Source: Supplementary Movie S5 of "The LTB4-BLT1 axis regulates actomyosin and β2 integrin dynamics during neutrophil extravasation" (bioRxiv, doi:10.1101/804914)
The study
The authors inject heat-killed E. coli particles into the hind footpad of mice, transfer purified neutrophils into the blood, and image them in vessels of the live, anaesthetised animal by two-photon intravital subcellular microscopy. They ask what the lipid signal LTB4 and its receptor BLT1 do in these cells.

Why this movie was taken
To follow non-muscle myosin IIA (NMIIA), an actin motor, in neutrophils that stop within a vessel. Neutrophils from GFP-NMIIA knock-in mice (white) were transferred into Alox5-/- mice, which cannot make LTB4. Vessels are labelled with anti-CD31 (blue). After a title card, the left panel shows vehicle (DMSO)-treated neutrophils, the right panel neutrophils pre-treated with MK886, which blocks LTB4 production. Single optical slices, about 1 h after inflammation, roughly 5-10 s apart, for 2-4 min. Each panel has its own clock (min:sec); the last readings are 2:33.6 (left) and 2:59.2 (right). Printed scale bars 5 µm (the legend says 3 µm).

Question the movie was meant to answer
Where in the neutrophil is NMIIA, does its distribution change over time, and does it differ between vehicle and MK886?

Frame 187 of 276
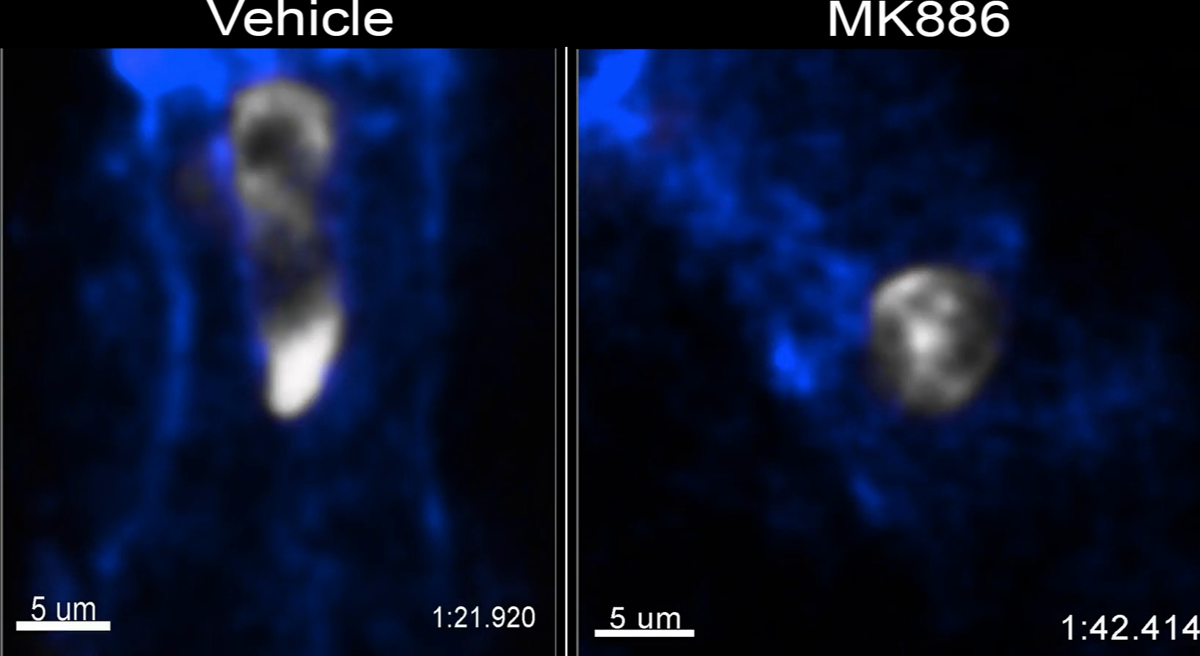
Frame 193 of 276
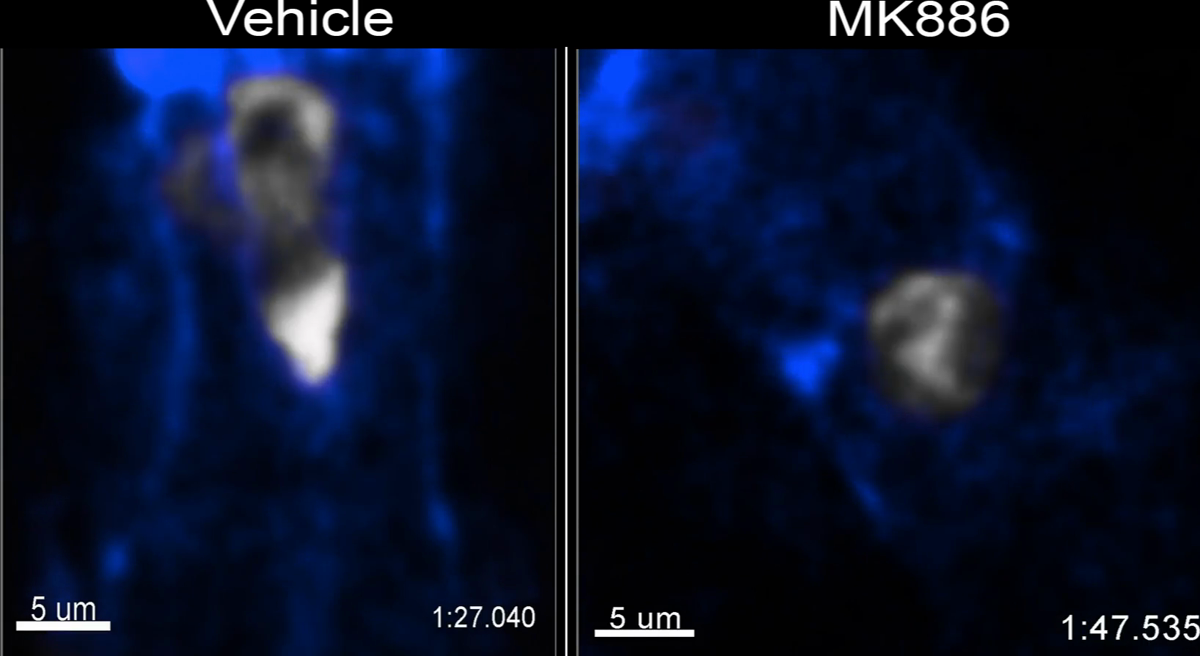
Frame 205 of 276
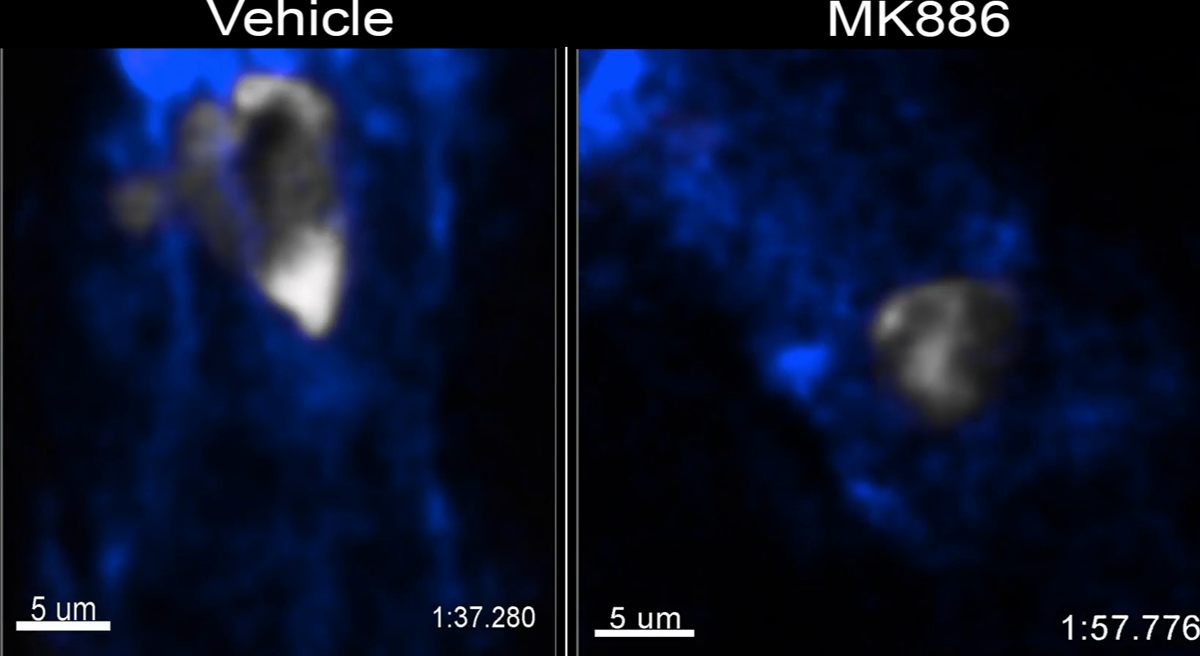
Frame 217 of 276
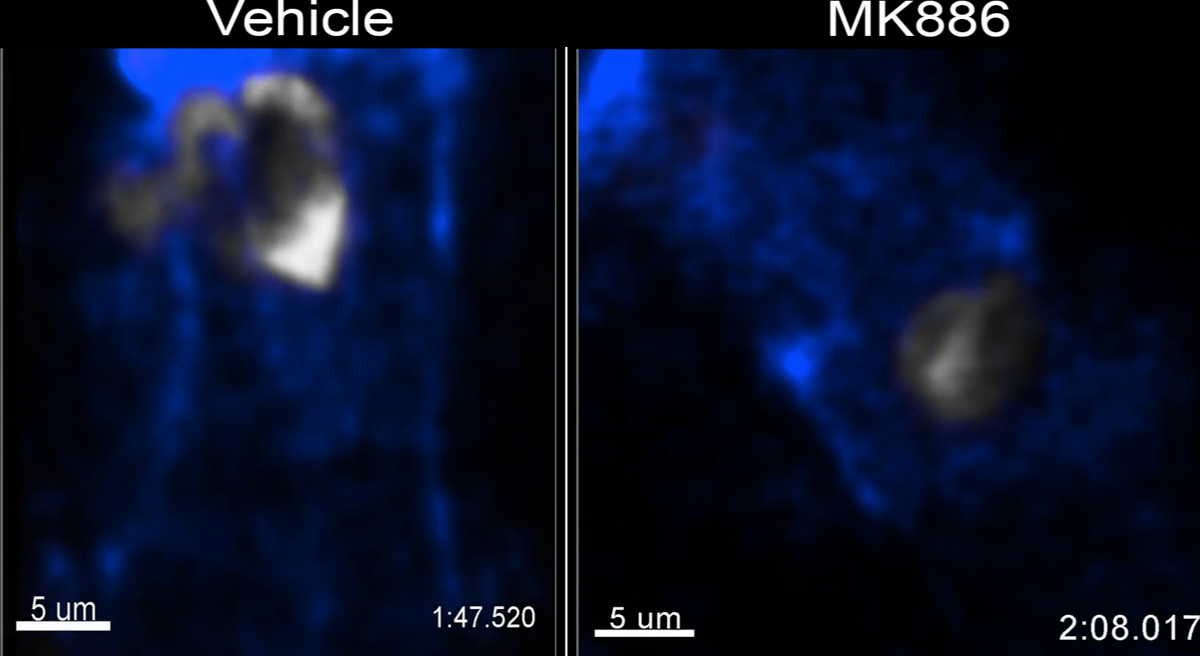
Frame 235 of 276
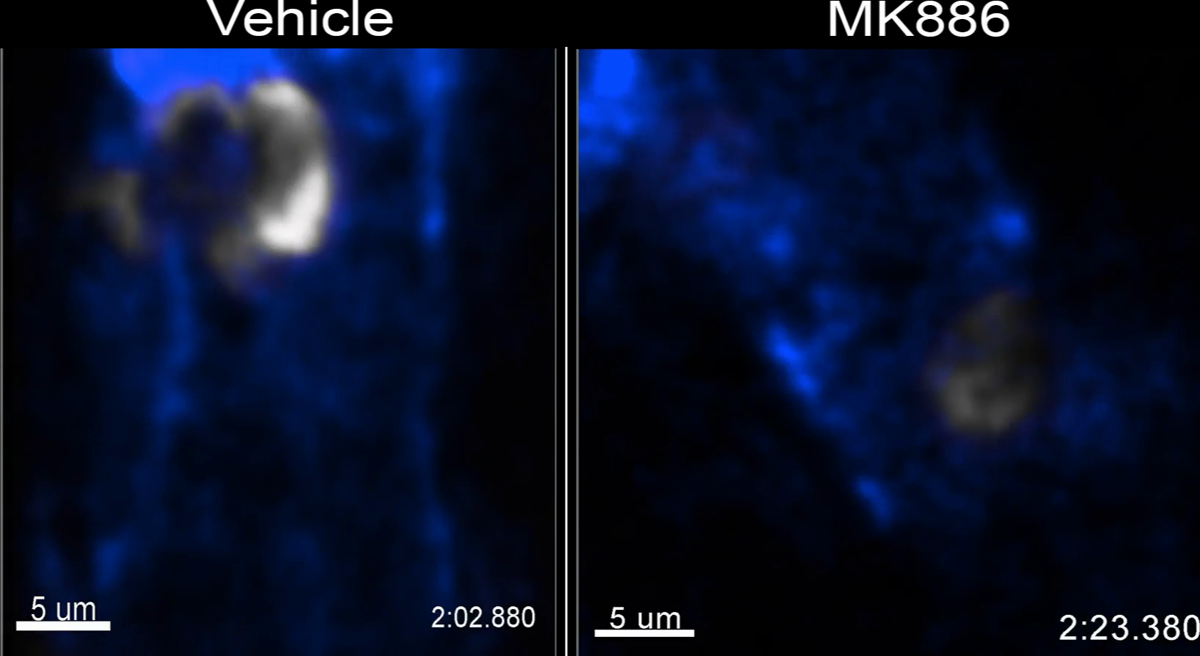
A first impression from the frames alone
The stalled front becomes part of the contractile pole. Seen: the leading end stalls from about 187-193 and carries an NMIIA cap by 204-217. From 228 to 255 that cap joins the rear wedge along the outer flank into one crescent, and the former front withdraws by nearly 1 µm. The contractile pole thus swings from along the vessel to across it. Inference: the swing involves the old front turning into rear as well as the rear moving round, so losing protrusive identity at the blocked tip may help the side protrusion win. This front-to-rear switch is more specific than the sustained rear myosin expected from the background.

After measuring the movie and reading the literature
Stalled neutrophil front merges into its contracting rear
In one neutrophil (1 of 1 that stalled and turned) inside a live mouse vessel, a side bulge appeared, the original tip stopped, and about 30-45 seconds later the tip brightened for myosin, drew back and merged with the myosin-rich rear, which fits a losing front retracting rather than a front-to-rear switch that started the turn.

Said first: this is 1 event in 1 cell in one optical slice. The tests that would settle it (full stacks, an actin or PI3K reporter, more cells) cannot be run on these files.

A neutrophil crawling in a vessel pushes a front forward and pulls up a myosin-rich rear. The vehicle cell in Movie S5 does this for over a minute, stops beside a CD31-bright mass, and turns across the vessel. Does the old front become part of the contractile rear, and does that help the turn?

The described event is there. The tip stands still from about 82 to 123 s, then withdraws 1.3-1.5 µm by 138 s on the printed bar. The gap between tip cap and rear wedge closes from about 0.4 of cap brightness to 0.94, and the bright pole swings about 90 degrees. Drift, cropping and splicing do not explain it.

Two details change the reading. The cap is not acquired at the stall: the tip was as bright while advancing, and brightens only at 118-123 s in 6 of 6 definitions. A later preprint finds myosin at the leading edge of migrating mouse neutrophils, footpad included, so a cap is no mark of lost front identity. And the side bulge appears at 77-92 s at every threshold, before cap brightening and withdrawal. Within this slice, myosin gain at the old tip did not start the bulge; whether it helped later is untested.

Compaction and convergence are sufficient for the crescent: summed luminal-body signal is about flat while the cap brightens and the gap fills, and the area shrinks. They are not proven. The same sum falls 28% between 87 and 112 s, the result depends on the boundary, and bright-pixel signal rises 40%. Material does leave the slice, and Fig. S1E shows front and rear at partly different depths at 51 s. Also against a simple story, the bulge dims, and a thin strand re-extends from the old tip in the last image.

The paper does not report it. Fig. 2G stops at 0:56, the text is silent in the passages read, and the S4 model draws myosin around the luminal body during crossing without a stalled first front. The kind of event is known: in HL60 cells with competing fronts, myosin gathers at the losing front after the decision. What is left as new is one intravascular example with fusion of old tip and rear. S6 and S9 cannot test it, and the MK886 cell is no control.

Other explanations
1. Out-of-plane motion (about 25%): rear material enters the slice beside the old tip. FOR: 2 µm steps, deconvolved; Fig. S1E, apparently this cell displayed flipped, has the front mainly in Z1-Z2 and the round rear in Z2-Z4 at 51 s; body signal falls 28% from 87 to 112 s, so exchange between slices does occur. AGAINST: body signal is about flat during the fusion itself, and the cap brightens while the gap is open. Not excluded.
2. Ordinary trailing body in transmigration (overlaps the best explanation): whatever is left in the lumen becomes rear. FOR: MyoIIA gathers at the rear of T cells in transmigration. AGAINST: nothing decisive.
3. Front-to-rear switch that causes the turn (about 10%). FOR: local cap rise before fusion. AGAINST: the bulge is earlier at every threshold. A cap rise in another slice could have been earlier; untested.
4. Drift, cropping, splice or clipping (about 5%): against, checks.

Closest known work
Nearest: PMC10150694 (opened), HL60 cells with competing fronts: myosin sits at the original rear and 'accumulation of myosin at the losing front follows after the decision has been made'. Same: losing front, late myosin, retraction. Differs: in vitro channels, cell line, symmetric split. Left as new: one in vivo, intravascular example, with fusion of the old tip to the rear.
PMC8595366 (opened): myosin relocalisation lags Cdc42 in reversals; channels, optogenetics.
PMC13015316 (opened): GFP-NMIIA mouse neutrophils, including bacterial-particle footpads, carry fluctuating NMII at the leading edge, so a tip cap is ordinary; passages read do not describe a stalled intravascular front becoming rear.
PMC3777879 (opened): MyoIIA at the rear of T cells in transmigration; other cell type.
PMC6581778 (opened): lymphocyte F-actin in transmigration in vivo; actin, not myosin.
PMC5614560 and PMC10553818: seen in search only.

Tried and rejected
Drift, cropping, splicing: rejected. Clipping: only from 143 s. Outer-rim kymograph: rim gap unreliable once the tip curved; ridge measure used instead. Order and cap rise at several thresholds: order holds at all. Signal conservation as proof of no exchange: rejected, it depends on boundary and holds only after about 112 s. Edge of the CD31 mass: confounded by the bulge beneath it, so blocking could not be tested. S6 and S9 as repeats: wrong labels. Published JCB version: not found in PMC search.

